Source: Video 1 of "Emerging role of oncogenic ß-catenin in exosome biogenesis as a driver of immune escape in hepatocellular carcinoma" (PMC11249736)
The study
The authors use human liver cancer cell lines to ask whether β-catenin, including the mutated form carried by HepG2 cells, affects the release of exosomes (small vesicles released when a multivesicular body fuses with the plasma membrane) and communication with immune cells.

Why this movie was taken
It is the control recording for a comparison with HepG2 cells depleted of mutated β-catenin. These HepG2 cells carry a doxycycline-inducible control shRNA (shCtrl) and express CD63-pHluorin, a pH-sensitive fluorescent reporter on the exosome marker CD63; it is dim in acidic compartments and bright at neutral pH. Live TIRF microscopy (100x objective, penetration depth set to 100 nm, 37 °C) shows only the part of the cell close to the coverslip. Single greyscale panel, no labels, clock or scale bar. The paper gives 2 min of recording at 10 Hz, after bleaching with high laser power; the file has about 450 distinct frames, so the exact time per frame is unsure.

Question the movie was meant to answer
How does the CD63-pHluorin signal near the base of a control cell behave over time, and where and how often do any changes occur?

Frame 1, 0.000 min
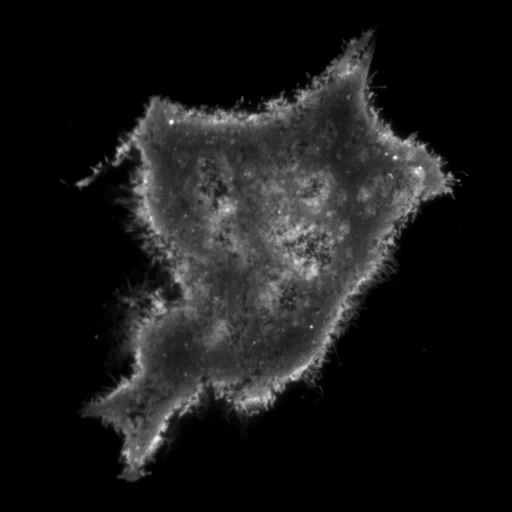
This HepG2 cell is kept competent to release exosomes: the control shRNA leaves its mutated β-catenin in place. CD63, a tetraspanin, cycles between late endosomes, multivesicular bodies (MVBs) and the plasma membrane. The proton pump keeps the MVB lumen acidic, so the pHluorin, which faces that lumen, stays quenched. When an MVB docks and fuses, protons escape, the reporter meets neutral medium and a spot should brighten abruptly, then fade as CD63 spreads through the membrane or exosomes drift away, or persist if they stay trapped beneath the cell. Counting such flashes at the base gives a baseline for comparison with β-catenin-depleted cells.

At this moment most visible signal probably comes from CD63 already on the surface, since it outlines the whole adherent footprint and its fringe of fine protrusions, where folded membrane packs more reporter into the thin TIRF layer. The mottled central patches probably reflect uneven membrane topography or adhesion, though weakly acidic endosomes lying close to the base could contribute. A few compact bright puncta sit near the margins and corners, with fainter ones scattered across the base. They could be recent fusions, lingering exosome deposits or non-acidic endosomes; one frame cannot tell, because fusion is defined by its sudden onset.

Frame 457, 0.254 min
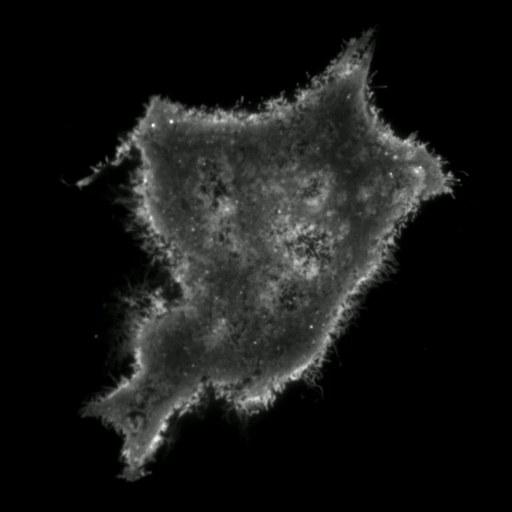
An MVB has most likely just fused with the plasma membrane at one corner of the cell, beside the punctum that was already bright there. CD63-pHluorin is at background at this site until about 0.12 min, reaches near-full brightness within a few frames (0.124–0.134 min), then dims in place to roughly half by 0.254 min. Rapid onset followed by slower decay fits a lumen neutralised as the fusion pore opens, with CD63 then dispersing in the membrane or exosomes escaping. A faint halo grows around the site while its centre dims, which favours some sideways spread of CD63. The remaining compact signal suggests that some cargo stays, probably exosomes trapped against the coverslip or incompletely collapsed MVB membrane.

The older neighbouring punctum persists but loses about a third of its signal, so it is a long-lived deposit or compartment rather than a new fusion. Another spot, among the protrusions at the concave left margin, flickers on and off several times between about 0.04 and 0.19 min and then stays off. Repeated on-off switching without a decay does not fit a single fusion; a protrusion tip or attached vesicle bobbing in and out of the evanescent layer is more likely. The rest of the footprint barely changes, making a general shift in adhesion or focus an unlikely cause of the corner flash.

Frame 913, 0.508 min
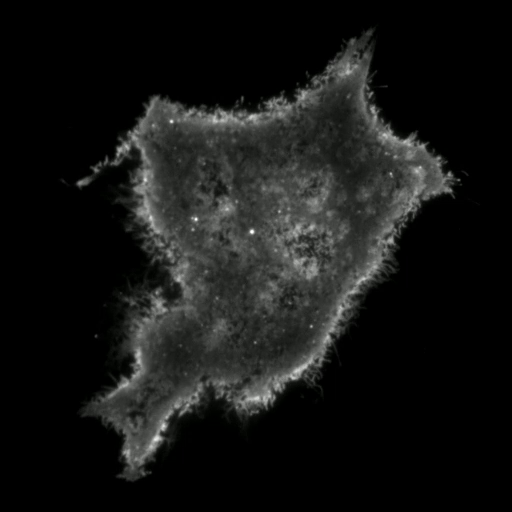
Three more MVBs have probably fused, now beneath the cell's interior rather than at a corner. The first lights up beneath the upper left interior at 0.357 min and is brief: its peak falls to about a third within 0.05 min while a faint halo forms around it, as expected if neutralised CD63 spreads into the plasma membrane. The second starts at 0.461 min beneath the left interior, right beside a faint, older punctum, and is smaller and dimmer in place by 0.508 min. The third, nearer the middle of the base, is abruptly bright at 0.501 min; its decay is still to come, so its identity as a fusion is provisional. With no travelling spot seen leading to these sites, the MVBs were probably already docked but quenched.

The earlier corner fusion is down to under a fifth of its peak while the older punctum beside it stays bright, so most of its cargo was short-lived and a small part was retained. The unchanged footprint argues for isolated local releases, irregularly timed, rather than a whole-cell response.

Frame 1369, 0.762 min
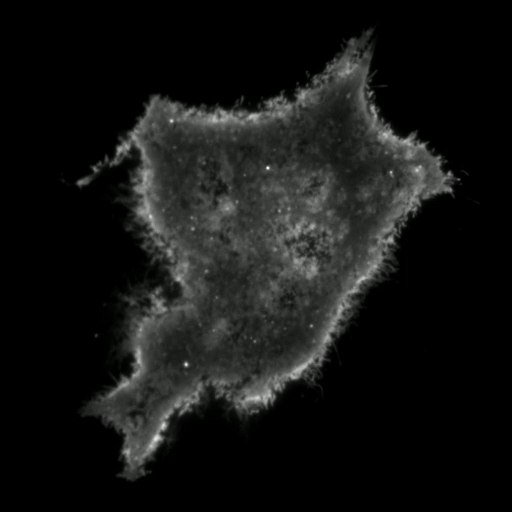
The central event now behaves as an MVB fusion should: after its onset at 0.501 min, the CD63-pHluorin spot falls in place to about half by 0.55 min and a third by 0.62 min, while a weak halo appears around it. This supports the earlier provisional reading, with CD63 spreading into the membrane or exosomes drifting away within seconds. Its companion, beside the older punctum, has also largely gone.

A weaker flash at 0.611 min beneath the lower interior opens into a diffuse cloud and vanishes within about 0.1 min, as expected of an MVB emptying its membrane CD63 sideways. Another MVB probably fuses beneath the upper interior at 0.621 min, but its spot keeps about four-fifths of its signal through 0.762 min with little surrounding halo. The reporter there stays at neutral pH, perhaps because exosomes are held under the cell or the MVB has not fully collapsed; a stationary non-acidic endosome is harder to exclude. A small flash near the tip of the upper right projection at 0.541 min is too weak and brief to assign. A further candidate lights up at about 0.76 min near the base of the broad lower extension. Release sites thus appear scattered, with no clear repeat of a fusion at one spot so far, and cargo seems to leave at different speeds.

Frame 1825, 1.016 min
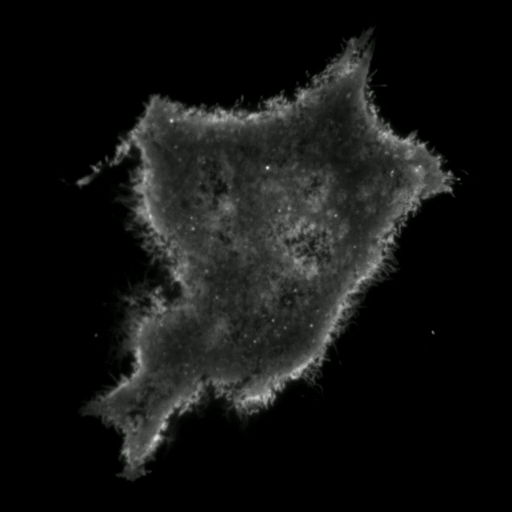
MVB fusion continues, with two bright events close in time beneath the lower part of the cell. The one at the base of the lower extension, bright at 0.762 min, now decays: its centre falls to about half by 0.83 min and about a third by 0.89 min while the membrane around it becomes brighter. That outward spread fits CD63 moving into the plasma membrane, and it is not what withdrawal from the TIRF layer or reacidification after a brief pore opening would give on their own. The second starts at 0.768 min beneath the lower interior, is at least as bright, and loses most of its signal within 0.1 min, so this MVB disperses its cargo quickly.

By contrast, the upper-interior spot remains compact and still has about two-thirds of its signal 0.4 min after it appeared. Its reporter stays at neutral pH and confined, so trapped exosomes, an uncollapsed MVB or a non-acidic endosome remain possible.

Weaker flashes follow in the lower extension (0.829 min) and near the tip of the upper right projection (0.862 min), where the spot reappears at the site of the small flash at 0.541 min. Two MVBs could have used one site, but one compartment or vesicle moving in and out of the evanescent layer is as likely, since no halo forms. No bright onset follows until the end of the interval. A particle outside the footprint, visible faintly from about 0.92 min and brightening in steps afterwards, is probably CD63-bearing material settling on the coverslip; its location rules out local MVB fusion.

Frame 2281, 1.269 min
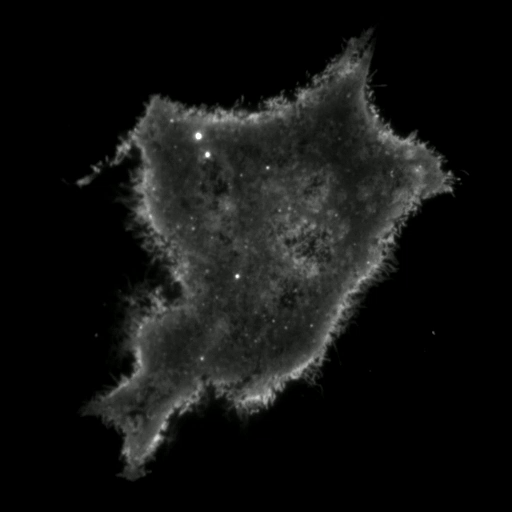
MVB fusion probably resumes as a cluster: after about 0.28 min without a bright onset, four bright CD63-pHluorin flashes begin within 0.15 min. The first, near the base of the lower extension, starts at 1.046 min and is down to about half by 1.269 min. Another starts beneath the upper left interior at 1.086 min, a third beneath the middle of the base at 1.102 min, and a fourth, as bright as any, at 1.196 min, close to the second but distinct from it. A dimmer flash beneath the upper centre at 1.089 min is gone within about 0.1 min.

The second and third shrink and dim without moving, yet each keeps half or more of its signal at 1.269 min, so their neutralised cargo disperses more slowly than in the earlier brief events. The fourth has hardly decayed, so it is a provisional fusion. These large spots carry two to three times the signal of several earlier flashes, which could reflect larger MVBs or more CD63 per MVB.

The second site lies about one spot-width from the brief flash of 0.357 min, and the fourth is nearby, so this stretch of membrane may be a favoured docking region, but such grouping could be chance.

The older corner punctum and the upper-interior spot have both dimmed by more than the surface signal around them, consistent with slow cargo loss on top of bleaching.

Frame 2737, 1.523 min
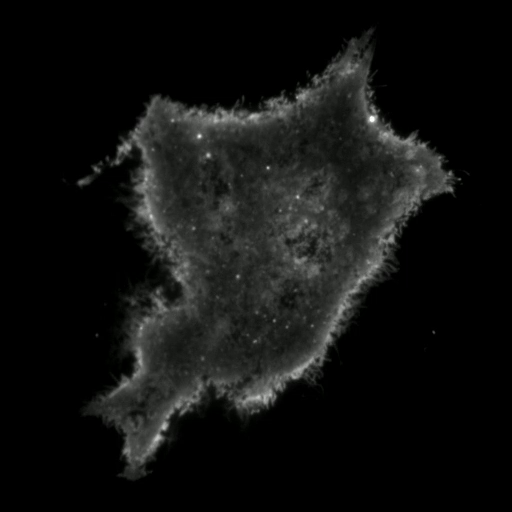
The brightest site of the cluster, provisional until now, behaves as an MVB fusion: its CD63-pHluorin stays in place while shrinking and dimming to under half from 1.269 to 1.523 min. Its close neighbour and the mid-base site fade too, leaving small remnants. Bleaching alone is a poor explanation, because the upper-interior spot loses only about 7% over the same period, no more than the surface signal does. CD63 is probably spreading into the plasma membrane, or exosomes are escaping, more slowly than in the earliest brief events; a narrow pore or incomplete membrane collapse could slow this, but neither is resolved here.

Another MVB probably fuses beneath the central region at 1.370 min. Its spot appears abruptly and dims without travelling, and the membrane around it brightens while the centre fades, which favours sideways spread of CD63 over simple loss from view. At 1.493 min a large, bright spot lights up at the concave upper right margin; it has barely begun to dim by 1.523 min, so it remains provisional. Release thus continues singly after the cluster, and may extend to the cell's edge.

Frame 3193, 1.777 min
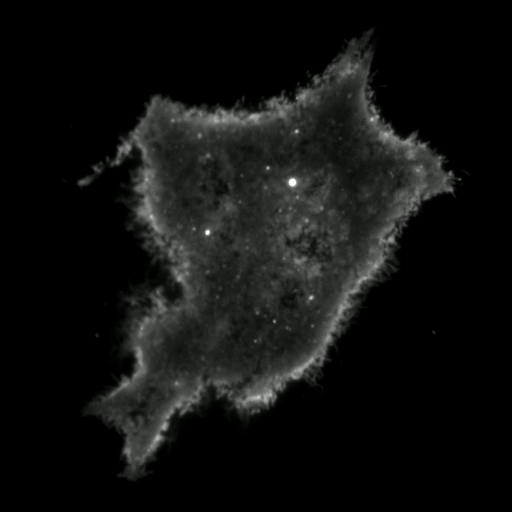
MVB fusion probably becomes frequent again, at well-separated sites. The margin event now fits fusion: its CD63-pHluorin dims in place to about a quarter of its peak, suggesting that release can occur at the cell's edge as well as beneath its interior.

New spots appear abruptly below the upper margin at 1.527 min, beneath the lower right interior at 1.584 min and beneath the left interior at 1.717 min. The first two dim without travelling but keep roughly 40% of their signal at the end of the interval, so part of their cargo leaves slowly; the third has only begun to dim. A flash near the base of the lower extension at 1.697 min is equally bright at its onset but halves within about 0.06 min. As its centre fades, the surrounding membrane grows brighter for about 0.05 min, then dims as well: this is one of the clearest signs so far that CD63 leaves a fusion site by spreading through the plasma membrane. A weaker, similarly brief flash follows beneath the lower left side at 1.707 min.

The largest, brightest spot of the interval appears beneath the upper centre at 1.764 min. It may be an MVB carrying more CD63, or simply one caught soon after pore opening; without a decay it stays provisional. The stable footprint and scattered onsets suggest independently docked MVBs, though a shared trigger cannot be excluded.

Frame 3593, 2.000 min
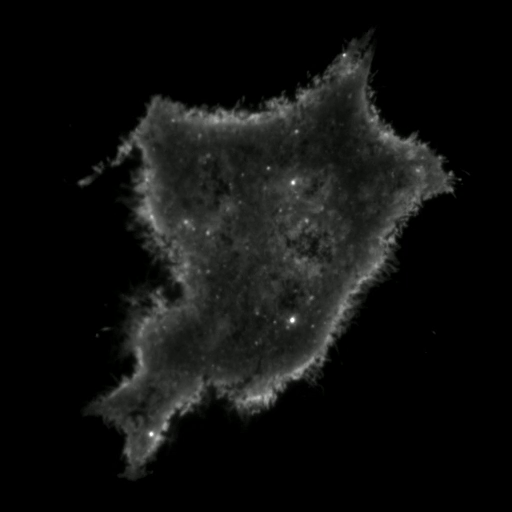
MVB fusion probably continues at the high rate of the last interval and now reaches the cell's extensions. The upper-centre event fits fusion: its CD63-pHluorin shrinks and dims in place to about half over 0.2 min, leaving compact signal that may be trapped exosomes or uncollapsed MVB membrane. The earlier left-interior spot fades to about a third of its peak.

A new, larger spot near it starts at 1.827 min and halves within about 0.09 min as a halo spreads around it, faster than its neighbour, yet it too keeps about a third of its signal at 2.000 min. Two nearby MVBs thus shed their mobile cargo at somewhat different speeds but retain similar fractions. Three more candidates follow: near the tip of the upper right projection at 1.901 min, close to but not on the site of the two earlier small flashes there, beneath the lower right interior at 1.934 min and in the lower extension at 1.951 min. The tip spot has already fallen to about half; the last two have barely dimmed, so they remain provisional.

This control cell produces about 22 bright candidate fusions, 7 in the first half and 15 in the second, plus weaker brief flashes in both halves. That difference in number could be chance. The later events are also individually brighter, which fading of the surface background would not produce. Perhaps MVBs arriving from deeper in the cell escaped the initial bleaching, or larger MVBs fuse late; pooled MVBs becoming primed together is also possible.

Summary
This control HepG2 cell probably fuses multivesicular bodies (MVBs) with its basal membrane repeatedly but irregularly. CD63-pHluorin is quenched in the acidic MVB lumen; a fusion pore neutralises it, so a spot lights up abruptly, then fades as CD63 disperses or exosomes escape.

Seven bright candidates start in the first half: one at a corner (0.124 min), then six beneath the interior and the base of the lower extension (0.357, 0.461, 0.501, 0.621, 0.758 and 0.768 min). After about 0.28 min without a bright onset, four begin between 1.046 and 1.196 min. Eleven more follow, beneath the interior, at the upper right margin (1.493 min) and in the extensions (1.901 and 1.951 min).

Most spots dim without travelling. At many sites the membrane around the spot brightens while its centre fades, direct support for CD63 spreading sideways. Some spots disappear within seconds, while others leave remnants; the upper-interior spot of 0.621 min still has over a third of its signal at 2.000 min. The footprint stays stable, while the interior surface signal falls by about 40%, probably through bleaching. Local release at dispersed sites therefore explains the flashes better than whole-cell movement.

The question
The movie answers in large part. Diffuse surface signal declines slowly, while compact spots appear within a frame or two and fade in place. About 22 bright candidates occur in the nominal 2 min, roughly eleven per minute: 7 in the first half and 15 in the second, a difference that chance could produce. They lie mainly beneath the interior, with some at margins and in extensions. Onset, spread and decay are clearest at 0.50–0.62, 0.76–0.89 and 1.697–1.78 min.

The count is approximate: weaker, briefer flashes would raise it, the real time per frame is uncertain, the brightest spots are clipped by the display, and late spots lack full decays. A spot that flickers repeatedly among the protrusions of the left margin (0.04–0.19 min) is probably not fusion. Exosomes are not resolved, and one control cell cannot show an effect of β-catenin.

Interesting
1. Neutralised cargo leaves at different speeds. The flash at 0.768 min loses most of its signal within 0.1 min, whereas the upper-interior spot lasts over a minute. In HeLa cells CD63-pHluorin signals lasted 107 s on average, far longer than those of a membrane or soluble vesicle marker, and were attributed to released exosomes held beneath or on the cell [PMC5839777]. The fast part here may be membrane CD63 spreading and the lasting part trapped exosomes, but this is a guess; decay fitting, brief external acidification and correlative electron microscopy could test it.

2. Bright candidates recur almost side by side: upper left interior (0.357 and 1.086 min), left interior (0.461 and 1.827 min) and upper centre (1.370 and 1.764 min). This may mark docking regions, but across all 22 sites the spacing cannot be told from random placement. Spatial statistics across cells, with labelled RAB27A or microtubules, could test it.

3. The later fusions are individually brighter than the early ones. MVBs that came from deeper in the cell may have escaped the initial bleaching, or larger MVBs may fuse late. The brightness difference is clear, its cause is not; recording without pre-bleaching would separate these.

4. CD63-bearing material appears outside the footprint: a particle that brightens in steps from about 0.92 min and is fainter by 2.000 min, and an elongated structure beside the left margin that appears at about 1.90 min. Fibrosarcoma cells leave CD63-pHluorin-positive exosome deposits on the substrate and along retraction fibres [PMC7190671], so settled vesicles or fragments of protrusions are both plausible. I am confident they lie outside the visible footprint, but not of their origin; a membrane dye, washing and electron microscopy could distinguish them.

